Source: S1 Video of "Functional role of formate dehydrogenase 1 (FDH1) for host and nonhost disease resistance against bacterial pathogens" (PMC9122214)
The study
The authors ask whether the metabolic enzyme formate dehydrogenase 1 (FDH1) has a part in plant responses to host and nonhost bacterial pathogens, using Nicotiana benthamiana and Arabidopsis thaliana, and where in the cell the protein is found. Earlier reports disagreed, placing FDH1 in mitochondria, chloroplasts or both.

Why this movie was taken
To follow the protein over time in living leaf tissue after bacterial treatment. Detached leaves of transgenic Arabidopsis (Col-0) expressing AtFDH1-GFP from the AtFDH1 promoter were treated with the nonhost bacterium Pseudomonas syringae pv. tomato T1 (1×10^5 CFU/ml). Single merged view, light-sheet microscope, Z-stack mode: green is AtFDH1-GFP, red/orange is chlorophyll autofluorescence of chloroplasts. The paper states 15 min of imaging at 30 s intervals, but the file has 151 frames, so the time per frame is unsure. Imaging began 40 or 60 min after treatment (the legend gives both). No clock or scale bar is visible in the first and last frames.

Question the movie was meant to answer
Where is the AtFDH1-GFP signal relative to chloroplasts after treatment with a nonhost bacterium, and does this change over time?

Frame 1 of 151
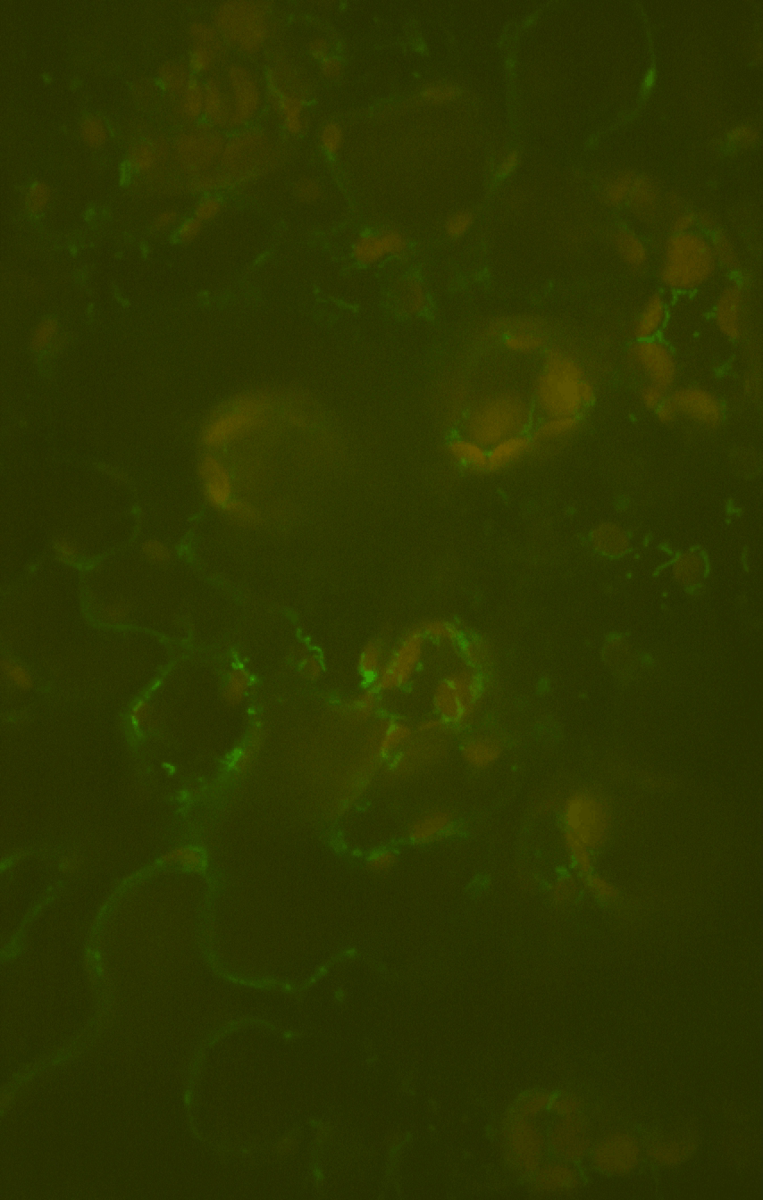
This is living Arabidopsis leaf tissue, where thin-walled, wavy epidermal cells lie over rounder mesophyll cells. In each cell a large vacuole presses the cytoplasm, with its chloroplasts and mitochondria, into a thin layer against the wall. FDH1 oxidises formate to CO2 and passes the electrons to NAD+, making NADH; in other work plants raise its level under stress. Here its own promoter drives the GFP fusion, so the signal reports where cells keep FDH1 at roughly native control. Pseudomonas syringae pv. tomato T1, a nonhost strain, should be sensed from the apoplast, and the experiment asks whether FDH1 then associates with chloroplasts.

At this moment FDH1-GFP sits mainly in small dots and short, worm-like bodies, the size and form expected of mitochondria, though no mitochondrial marker confirms it. Many lie in the peripheral cytoplasm away from any chloroplast, while others cluster on chloroplast edges or bridge neighbouring chloroplasts. The chloroplast interiors are not evenly filled with GFP, which argues against a large stromal pool. Fainter continuous lines along the wavy cell borders are probably thin cytoplasm or wall autofluorescence.

The leaf has already had 40 to 60 min with bacteria, so these contacts could be a response or simply crowding in thin cytoplasm; overlap through tissue depth could also mimic contact.

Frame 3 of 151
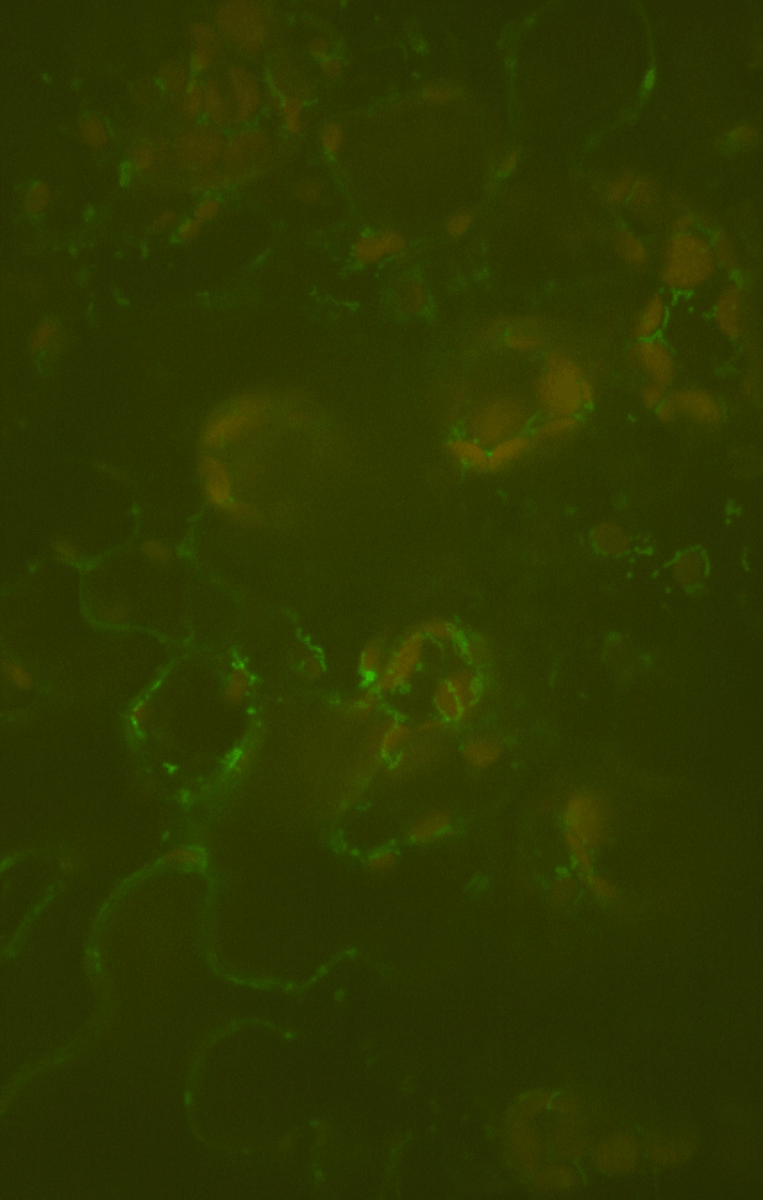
The FDH1-GFP bodies are moving and changing shape while the chloroplasts stay almost still, so the two behave as separate organelles. In the mesophyll cell with a ring of chloroplasts, small bodies between the ring and the chloroplast just below it regroup into a short chain, and the worm-like body lying across one chloroplast bends without leaving it. In the neighbouring cell above, a cluster at the end of a chloroplast spreads into several pieces. This mobility fits mitochondria. In Arabidopsis mesophyll they make long runs on actin, but those beside chloroplasts mostly wiggle over short distances, which does not require actin filaments (PMC7935954). The small shifts here look more like wiggling, though two steps are too few to tell.

Some contacts last across all three frames, including the bright clump beside the ring, but others shift, and FDH1-GFP neither fills the chloroplast interiors nor visibly accumulates on them overall. Organelles that remain at a chloroplast could be tethered or simply confined by thin cytoplasm. Without an untreated leaf, this motion cannot be attributed to the bacteria.

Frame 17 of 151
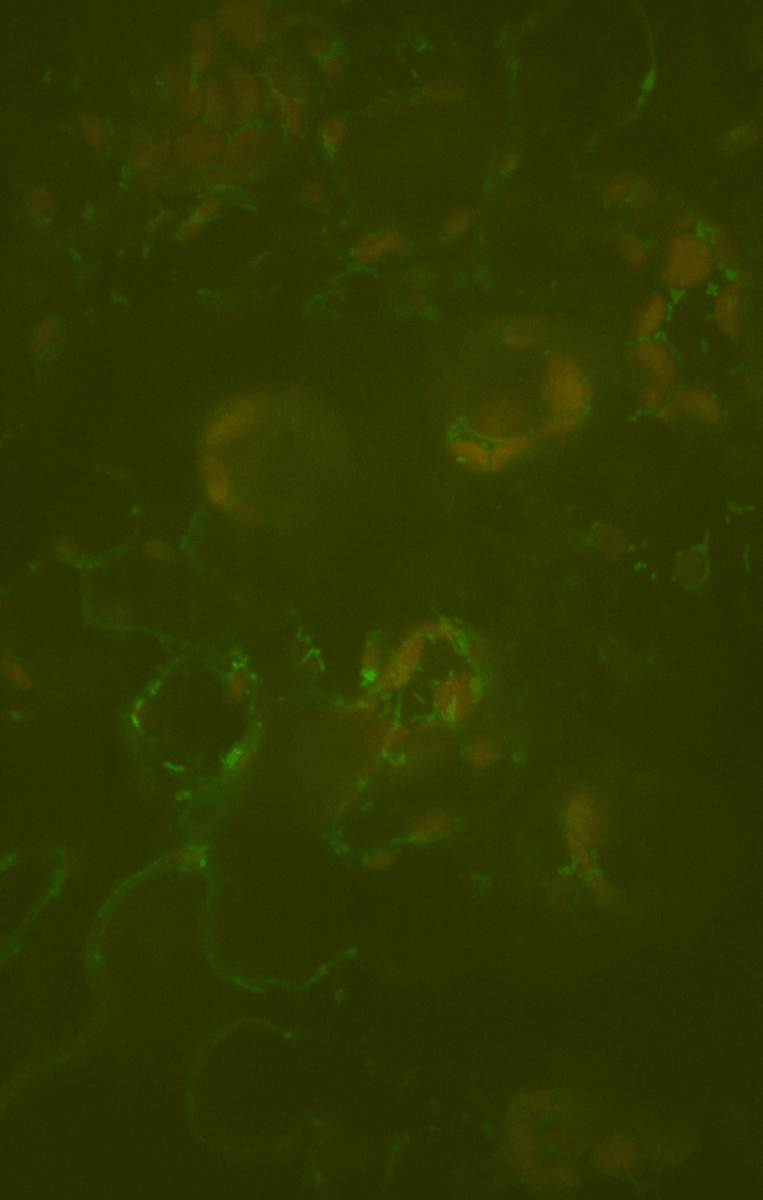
The FDH1-GFP bodies keep exchanging positions around chloroplasts that hardly move, so most contacts look temporary, while a few persist. In the ring-shaped mesophyll cell, the worm-like body that lay across one chloroplast shortens to a stub at its lower edge by mid-interval. Meanwhile other bodies draw out into thin, straight threads that frame the lower part of the vacuole and link three chloroplasts, most completely around frames 10 to 13, before parting into separate rods. Mitochondria stretched or lined up along cytoplasmic strands would look like this. The clump outside the ring stays put, as if that site holds or traps organelles.

In the mesophyll cell above, scattered bodies resolve into a curved strand along the inner face of two chloroplasts, while a rod farther along, near the large right-hand chloroplast, fades. A nearby small chloroplast keeps its FDH1-GFP rim, from which a short projection now extends. That rim is probably an elongated mitochondrion wrapped around it, though envelope-associated protein would look similar.

Local gains are matched by losses elsewhere, and chloroplast interiors do not fill with GFP. This favours redistribution of existing organelles over net recruitment or import so far; movement through depth could account for some disappearances.

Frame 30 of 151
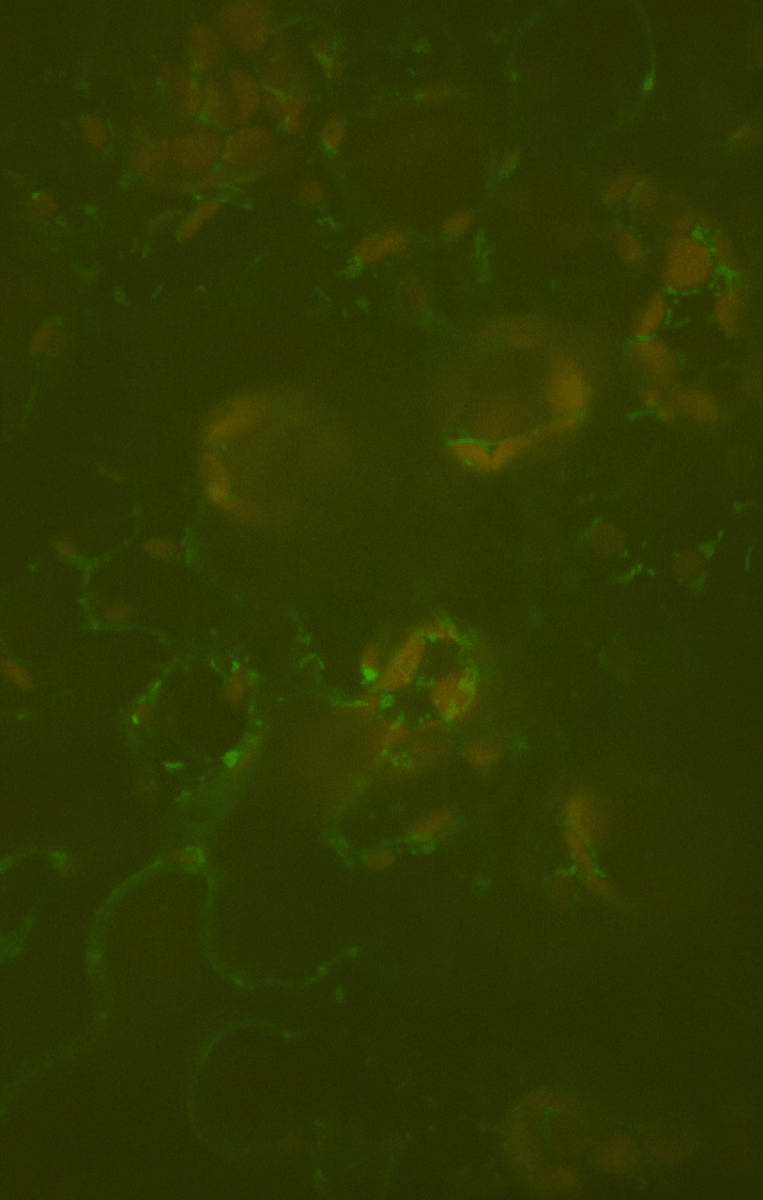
FDH1-GFP is being rearranged around the chloroplasts rather than taken up by them, and one contact now points to its carrier. The small chloroplast that had a FDH1-GFP rim loses most of it, and the signal gathers into a patch with a projection at one corner. A protein spread through the envelope should not peel away like this, so the rim was more likely an elongated mitochondrion. Beside it, separate dots become a longer body, through alignment, fusion or rotation into view.

In the mesophyll cell above the ring, the cluster at the strand's end brightens until about frame 25, then flattens as the strand draws closer along the two chloroplasts. The ring cell loses the free rods from its centre but keeps its outside clump. Its round right-hand chloroplast gains streaks over its outer face, joining a patch at its edge to one at its base. The streaks leave bare chlorophyll between them, as expected of thin bodies lying over the surface. In the mesophyll cell at the upper right, rods shift between chloroplasts.

Chloroplast interiors still do not fill evenly. Lasting contacts could reflect tethering or confinement, and without untreated leaf neither can be credited to the bacteria.

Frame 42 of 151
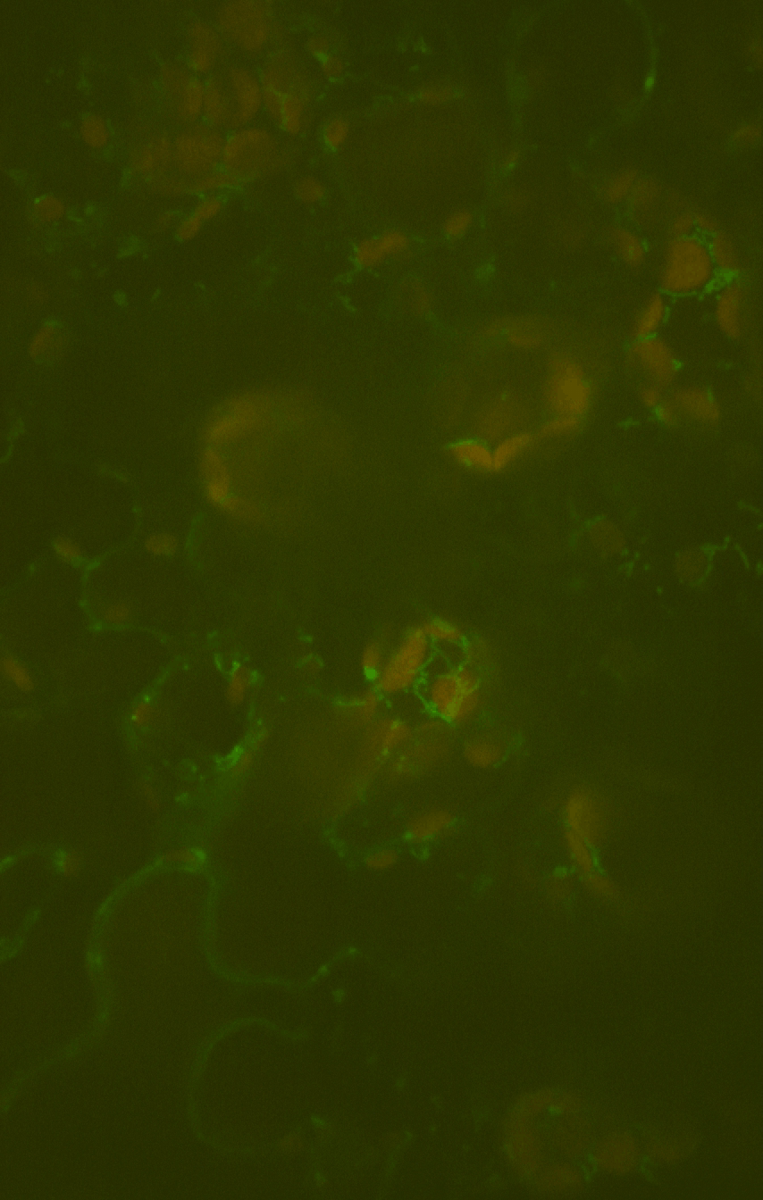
FDH1-GFP bodies in the ring-shaped mesophyll cell gather in the gap between chloroplasts and then open into a mesh. A small group already lies between the elongated and round chloroplasts at the start and grows into a thick bridge by about frame 34. It then throws a thin, curved arm into the gap, and by the end it has spread into a branched-looking mesh joining several chloroplasts. Mitochondria could do this by gathering and then elongating, by fusing, by lining up end to end along actin, or by moving into the imaged depth; overlapping separate organelles would look similar. Because they cross the gap, they probably lie in cytoplasm over the vacuole's face or in a strand through it. The streaks over the round chloroplast's outer face persist.

Contacts elsewhere loosen. In the cell above, the strand retreats to one of its two chloroplasts. In the upper-right cell, free rods give way to a strand along a chloroplast's inner edge, which then shrinks to a short piece. The ring's outside clump remains.

Chloroplast interiors still do not fill evenly, so FDH1 appears to be moving with its organelles, not into chloroplasts.

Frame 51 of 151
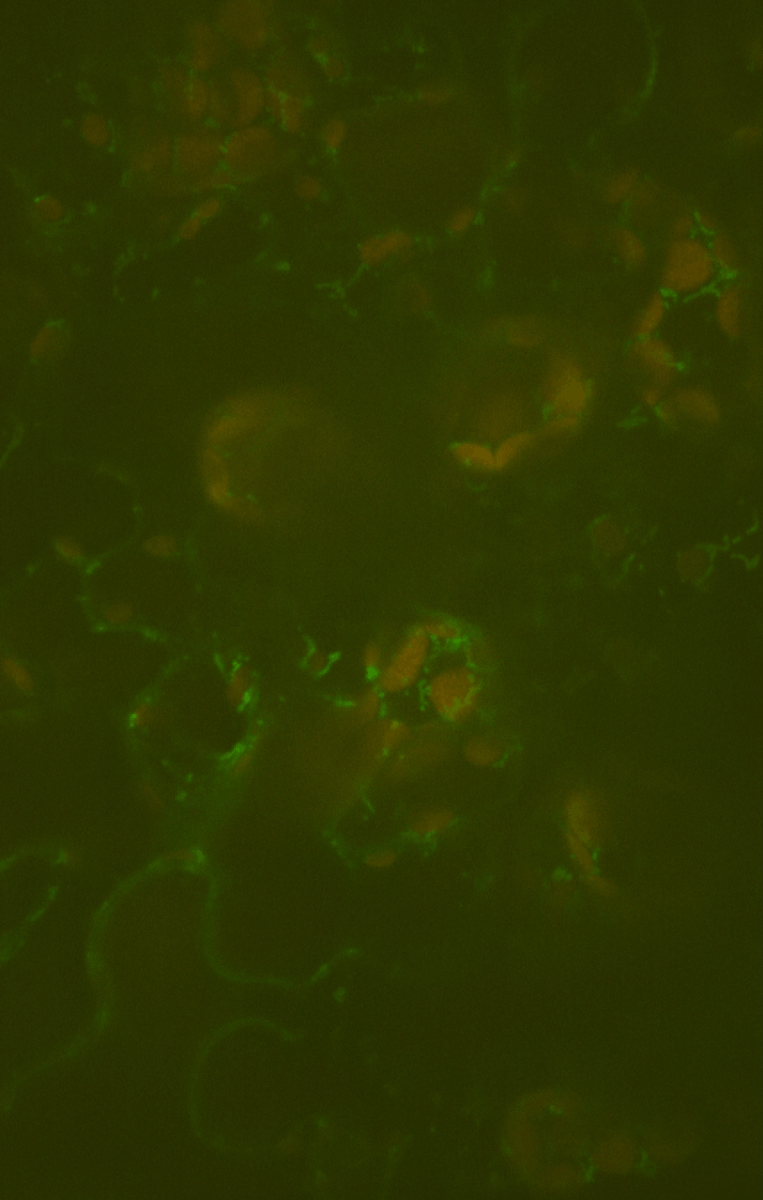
The FDH1-GFP mesh in the ring-shaped mesophyll cell is short-lived. Its bodies first loop around the gap and lie over the lower chloroplast, then crowd into a tangle at the gap's upper side, and finally spread into a thin arc along the margin, leaving the gap mostly open and separate dots beside the chloroplasts. Such quick turnover favours mobile mitochondria aligning and overlapping over a stable fused network, although rapid fusion and fission, or movement through depth, could look the same.

In the cell above, the remaining strand dwindles to a small spot at one chloroplast's end, so that contact is now nearly gone. The opposite happens left of the ring, where faint bodies become bright rods around a small chloroplast, and in the adjoining cell, where signal lengthens along a chloroplast's edge. The ring's outside clump persists.

Contacts are thus gained and lost in neighbouring cells without a shared direction, and chloroplast interiors stay unfilled, which suggests ongoing organelle traffic rather than a tissue-wide move to chloroplasts.

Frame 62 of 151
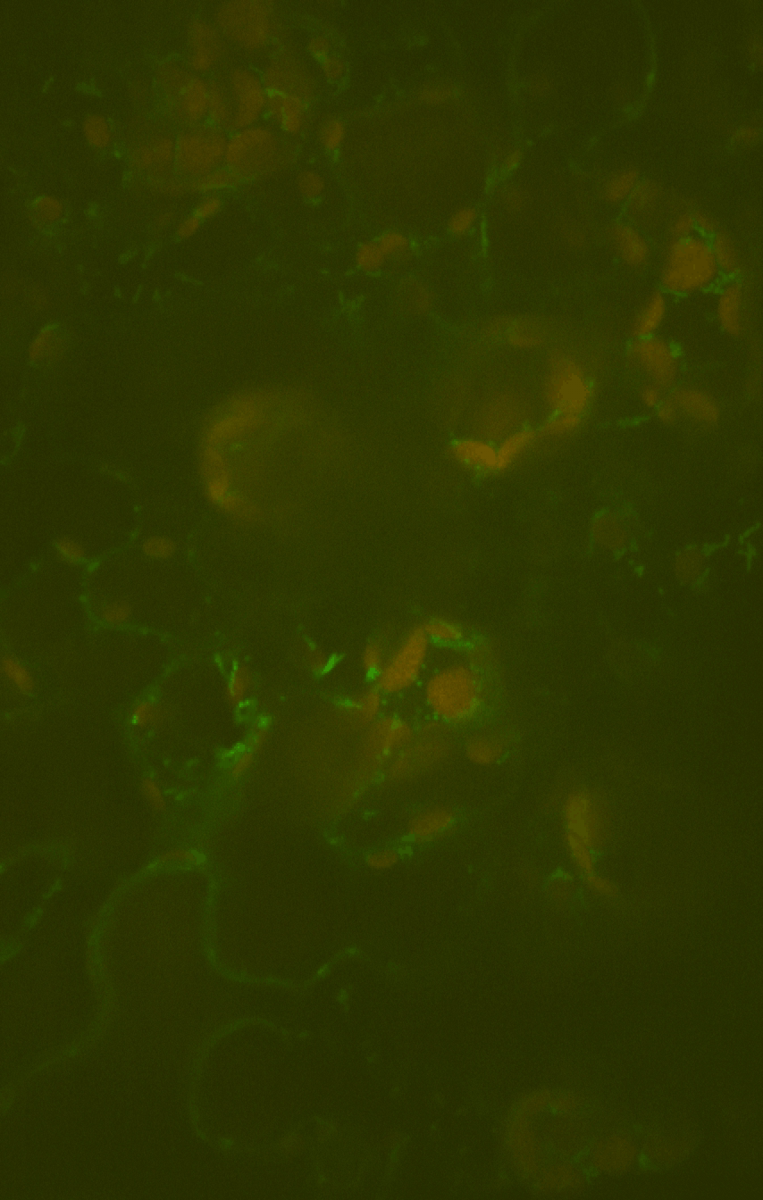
FDH1-GFP bodies in the ring-shaped mesophyll cell clear from the face of the lower chloroplast, suggesting that they had been lying on its surface rather than delivering signal inside. Flecks and curved pieces over that chloroplast thin out early, leaving mostly a partial rim. Meanwhile, loose pieces below the upper chloroplast gather into a compact bar, and separate dots remain in the gap. Mitochondria could do this by shortening, dividing or clustering; the frames do not separate these from tilting or movement through depth.

Elsewhere, the bodies beside the small chloroplast left of the ring draw together into a thicker rod, and branched bodies in the upper-right cell become more compact patches. Between the upper cells, bodies form a straight file that starts beside a small chloroplast and runs away from it, as expected if they lie along an actin bundle or in a narrow cytoplasmic lane, though neither is labelled.

The ring's outside clump still persists. Contact therefore varies by site, with no general build-up on chloroplasts or filling of their interiors.

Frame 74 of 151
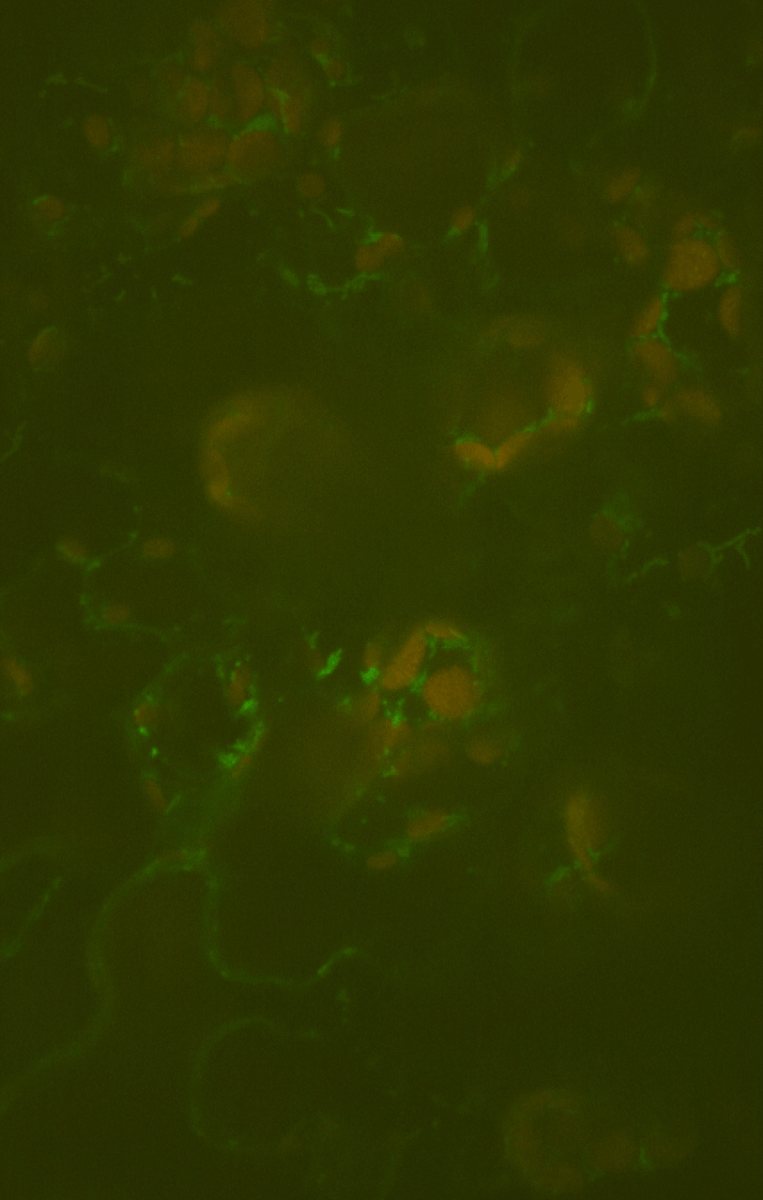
FDH1-GFP bodies return to a chloroplast edge they had largely left, so these contacts can be remade as well as lost. In the mesophyll cell above the ring, small bodies line the inner edge of the lower chloroplasts again, with a brighter spot at the right end from about mid-interval. In the upper-right cell, compact patches draw out into a thin strand along and between chloroplasts. Further left, scattered bodies build a curved chain reaching a small chloroplast. The file nearby bends and shortens but keeps its place beside its own small chloroplast, so that lane outlasts the bodies' changes in shape.

In the ring cell, the compact bar loosens into a thinner arc and the gap's separate dots give way to a clump beside the lower chloroplast; the outside clump persists. Mitochondria could change this way by aligning, elongating or regrouping, though tilt and depth remain alternatives.

Several sites gain edge contact together, but chloroplast interiors stay unfilled. Whether this is the start of a trend or a chance coincidence of ordinary traffic needs later frames and an untreated leaf.

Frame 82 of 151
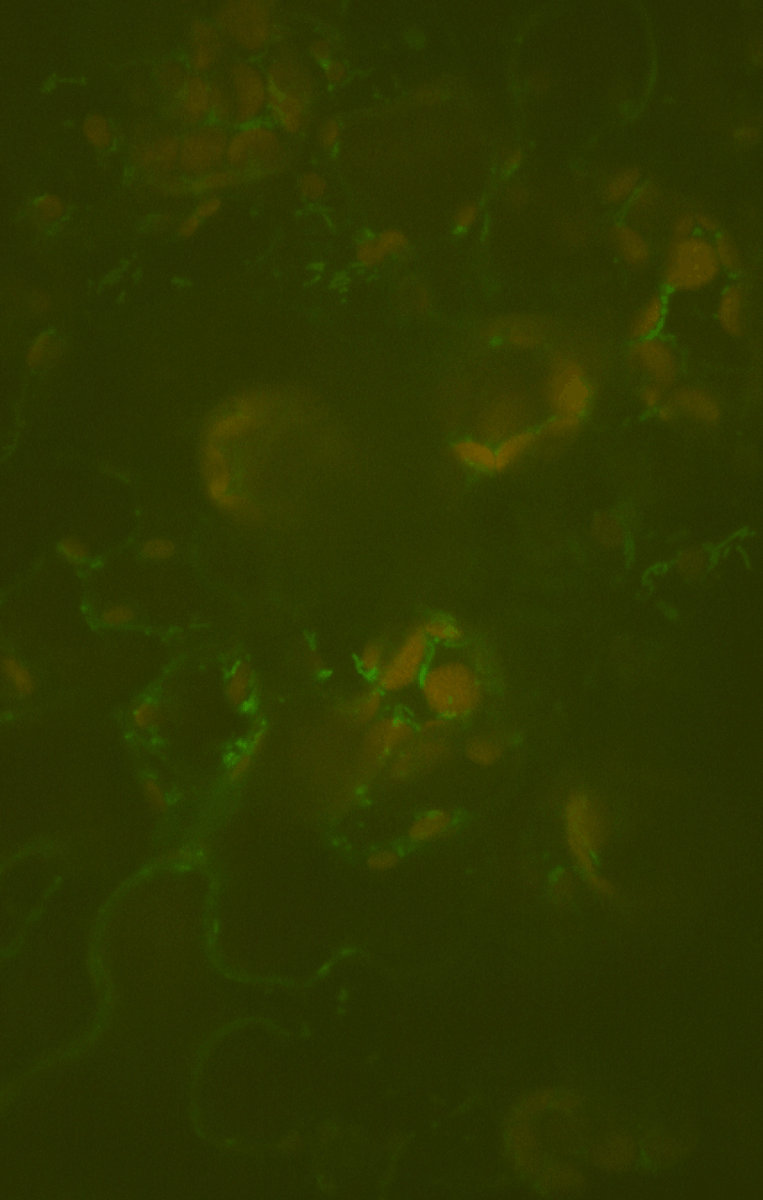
FDH1-GFP bodies drop some of the edge contacts they had just regained while keeping others, so the shared gain I noted was probably a coincidence of ordinary traffic. In the mesophyll cell above the ring, the line along the lower chloroplasts thins and its right-end spot fades by mid-interval. Further left, the curved chain breaks into a loose group of short pieces near its chloroplast. The upper-right cell keeps a strand along a chloroplast's inner edge.

In the ring cell, signal at the upper chloroplasts extends early into a rod between two of them and stays there, while the clump beside the lower chloroplast opens into curved rods. The persistent outside clump also loosens into a branched shape, suggesting that several mitochondria gather there rather than one static deposit.

To the right, a strand becomes separate dots and then a curled form. Fission and fusion, regrouping, or movement through depth could explain this. Chloroplast interiors still do not fill.

